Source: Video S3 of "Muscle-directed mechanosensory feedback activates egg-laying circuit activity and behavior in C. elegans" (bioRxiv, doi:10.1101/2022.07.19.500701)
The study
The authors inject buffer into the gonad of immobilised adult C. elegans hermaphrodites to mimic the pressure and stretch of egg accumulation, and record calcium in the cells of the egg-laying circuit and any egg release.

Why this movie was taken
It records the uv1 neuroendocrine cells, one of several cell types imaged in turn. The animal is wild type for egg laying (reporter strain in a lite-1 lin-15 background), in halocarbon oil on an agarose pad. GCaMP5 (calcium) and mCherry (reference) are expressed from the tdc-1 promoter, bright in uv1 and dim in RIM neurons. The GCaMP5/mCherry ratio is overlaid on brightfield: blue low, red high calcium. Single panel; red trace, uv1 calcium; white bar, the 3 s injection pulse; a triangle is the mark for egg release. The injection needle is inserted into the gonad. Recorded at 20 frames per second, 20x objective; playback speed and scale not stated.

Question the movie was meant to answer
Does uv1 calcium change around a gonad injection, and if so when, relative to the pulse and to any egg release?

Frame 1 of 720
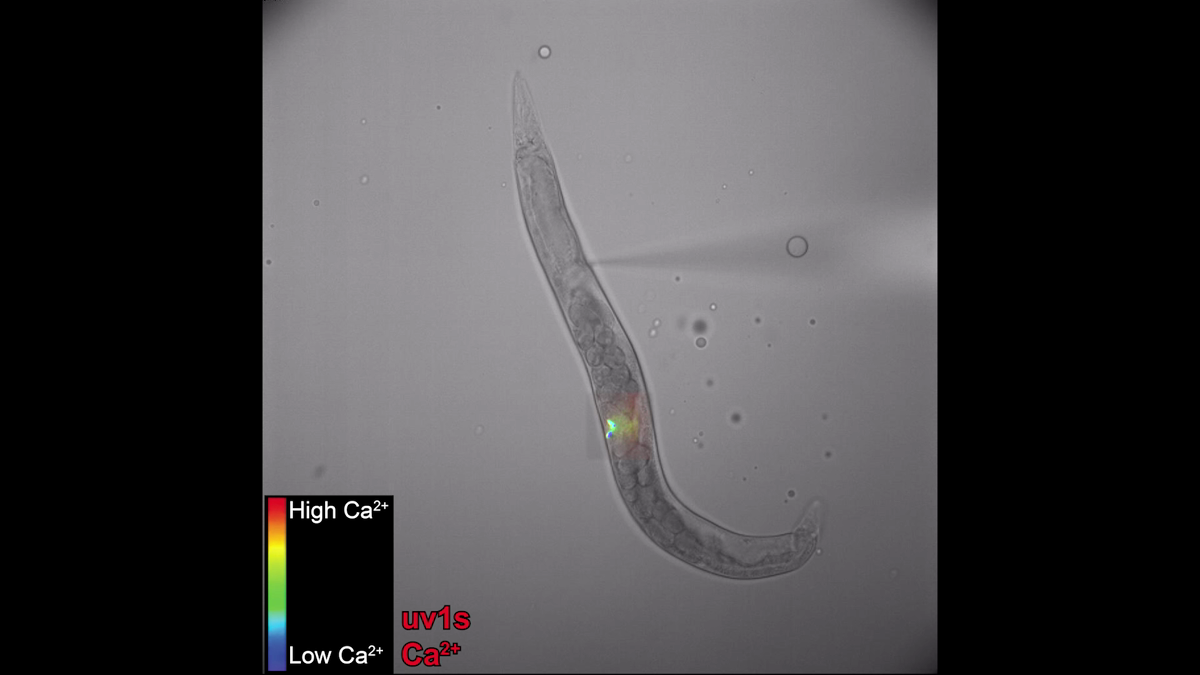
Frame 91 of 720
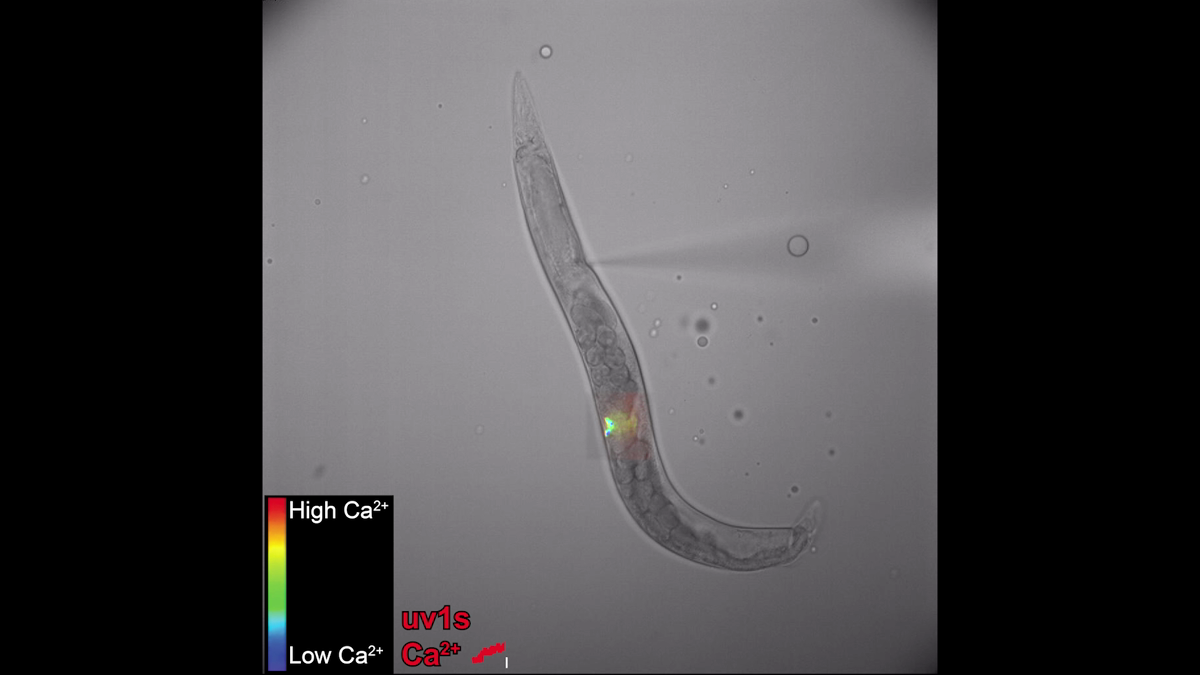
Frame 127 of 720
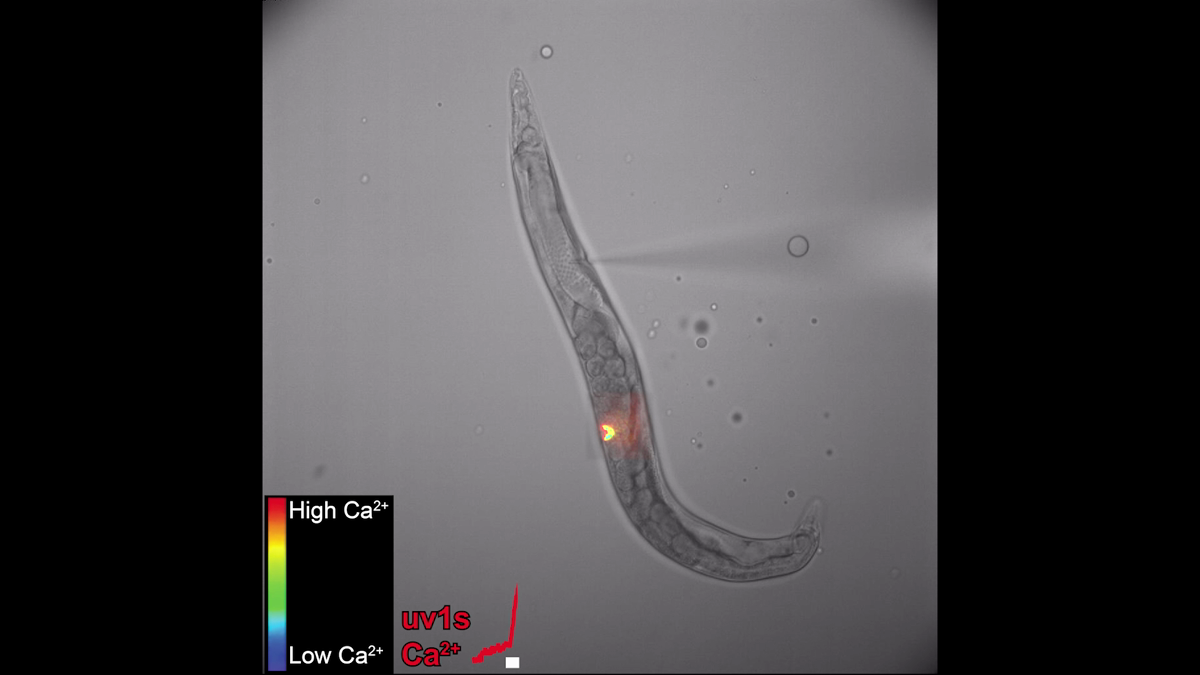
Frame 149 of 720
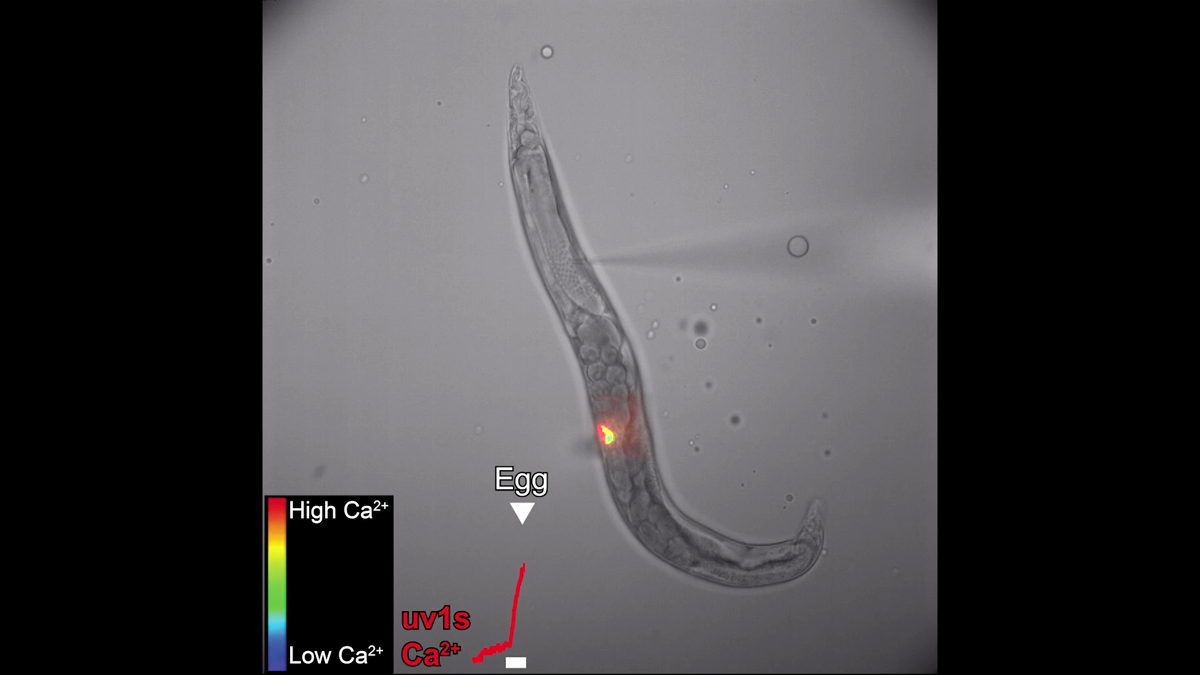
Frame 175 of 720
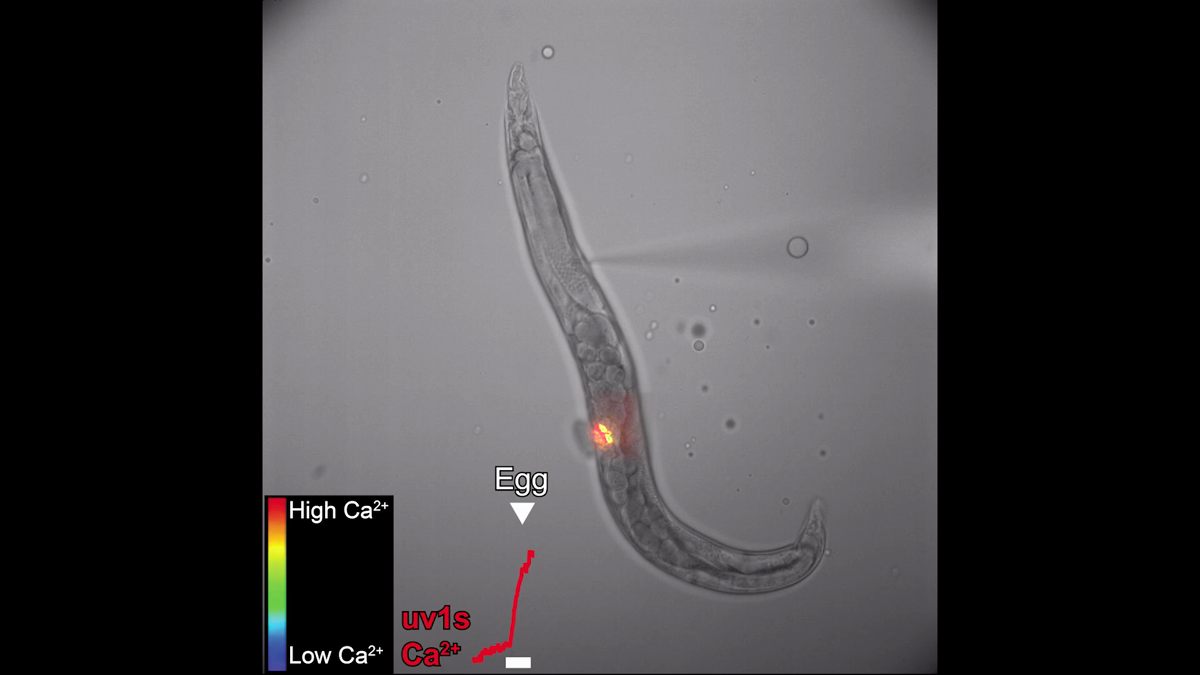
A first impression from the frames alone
Uv1 cells are displaced first and raise calcium only after a delay, well before the egg leaves. Seen: by frame 103 the gonad arm is swelling, and the uv1 cells have moved with the tissue while their ratio is still low to moderate. The trace then climbs steeply about 0.7-0.8 s after pulse onset, by the bar, and reaches most of its peak before the egg appears at frame 149. The early displacement is a partial internal control, because moving uv1 did not at first raise the ratio. Established: in behaving animals uv1 transients begin with release or only slightly before it. Inference: uv1 may report a threshold load or vulval muscle pull before birth, and not only egg passage. An egg pressing from inside, or sensor and calcium-entry lag, could also give the delay.

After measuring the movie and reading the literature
Egg-laying sensor cells respond before the egg leaves
In the one injected worm filmed for this cell type, the uv1 cells beside the vulva were pushed aside about half a second before their calcium rose, and calcium was mostly up before an egg came out about two seconds later, a timing the paper's own averaged graph already largely shows.

The tests that would settle cause could not be run here: separate colour channels, calcium-insensitive GFP, graded pressure, egg-free animals, or uv1 and muscle recorded together. What follows is order in time, in one animal (1 of 1 uv1 movie).

The uv1 cells sit where the uterus meets the vulva. In behaving worms their calcium begins with egg release or just before it, as the egg first deforms them (Collins 2016). Here the injection pulse starts at frame 91. The cells begin to slide tailward by frame 95 and stop at 103, about 7 pixels, along with the eggs and walls around them. The ratio does not rise over those frames; core colour moves slightly toward lower calcium. The steep rise begins near frame 107 (103 with a flat baseline), passes half its height by 127 and stands at 84% of peak at 149, when the egg is outside. So movement leads calcium by 0.4-0.6 s, and calcium leads egg emergence by about 2 s. The drawn pulse is longer than 3 s, so seconds may be overstated by up to a fifth.

The observation is confirmed; its interpretation is partly supported. Emergence of the egg cannot have caused this onset. An egg pressing from inside or entering the canal could have, because the canal is not resolved. Bulk sliding need not strain a cell, so the first displacement is a weak control. Swelling at vulva level was already half complete when calcium began, so threshold, gradual build-up and sensor lag all fit.

Active muscle pull is unlikely to be necessary: unc-54 animals, which cannot contract the vulval muscles and almost never lay, show a prompt uv1 rise with a peak not significantly different from wild type (Fig. 2H, I). The smaller egl-17 response implies that vulval muscle contributes in some other way, perhaps through a released signal (authors' suggestion).

Delay after movement is not special to uv1. It was clear in 2 of the 3 other injection movies measured: about 40 frames for vulval muscle and 66 for VC. Fig. S1I shows body area rising ahead of muscle calcium.

The source paper already plots the main point. In Fig. 2C the mean uv1 trace climbs inside the pulse, with about six egg ticks beginning near its end, and the text says the order differs from that in behaving animals. I found no mention of uv1 displacement before calcium, but did not open Fig. 1, 3, 4, S3 or S4. Yan 2025, on uv1 and vulval opening, was not openly readable. What is left as new is a timing detail from one worm.

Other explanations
Probabilities overlap; several may act together.
1) Signal from excited vulval muscle, without contraction (about 0.35 as main driver). For: smaller egl-17 peak; muscle calcium persists in unc-54; mean half-max muscle 2.4 s, uv1 3.4 s (difference n.s.). Against: nothing direct; this movie has no muscle channel and no block was tested for uv1.
2) Pull by contracting vulval muscle, as suggested by the reader (about 0.1 as necessary for onset). Against: prompt unc-54 uv1 response. For: unc-54 mean trace plateaus lower early (Fig. 2I), so contraction may add a later part.
3) Egg pressing from inside, or entering the canal, before it emerges (about 0.3 here). No egg is outside at frames 105-147, but the canal is not resolved, and unc-54 animals also hold eggs, so this is not excluded.
4) Sensor and calcium-entry lag (about 0.4 that it explains much of the 0.4-0.6 s). One ramp cannot separate lag from threshold.
5) Motion or focus artefact (about 0.05). Against: ratio did not rise during the largest shift, rose while axial position was flat, and stayed up to the end. For: the haze beside the cell does change with the shift, and separate channels are not available.

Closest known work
Source preprint 10.1101/2022.07.19.500701 (opened): nearest of all; plots the averaged early uv1 rise. Left over: the displacement-first detail in one animal.
PMC5142809, Collins 2016 (opened): nearest other paper. uv1 transients start with or slightly before egg release, at the first deformation by the egg, and peak about 2 s later; some occur without eggs. Same: mechanical link, onset can precede release. Differs: here onset leads emergence by about 2 s, under injection.
PMC11800740, Yan 2025, uv1 feedback of vulval opening (not opened: not in the open collection; title from the reference list). May cover the mechanics; content unverified.
PMC13345242 (opened): describes uv1 as sensing internal uterine pressure; says process stretch versus soma pressure is unclear.
PMC12633729 (opened): cites the injection result; no uv1 timing in the passages read.

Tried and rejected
Went against the reading: flat-baseline calcium onset at 103 shortens the gap to 0.4 s; the trace drifts up before the pulse; local swelling had already begun during the delay; the haze beside uv1 changes from about frame 97 with the shift; muscle and VC also lag movement, so the delay is not a uv1 property; the drawn pulse is longer than 3 s at 20 fps.
Rejected: ratio rise as motion artefact (ratio fell slightly during the fastest shift); repeated frames or splices (differences non-zero through frame 241).
Not used: later ventral shift of uv1 (centroid biased by the growing red halo). Stage-drift controls (bubble, debris) were measured but their output was cut off; no stage jump seen by eye.
Failed: first vulva-level kymograph (replaced in 24); dye-movie trace extraction. HSN onset flagged at 127 is noise: the trace then falls and rises after the pulse. Patch tracking in other movies loses lock later and is used for onset only.

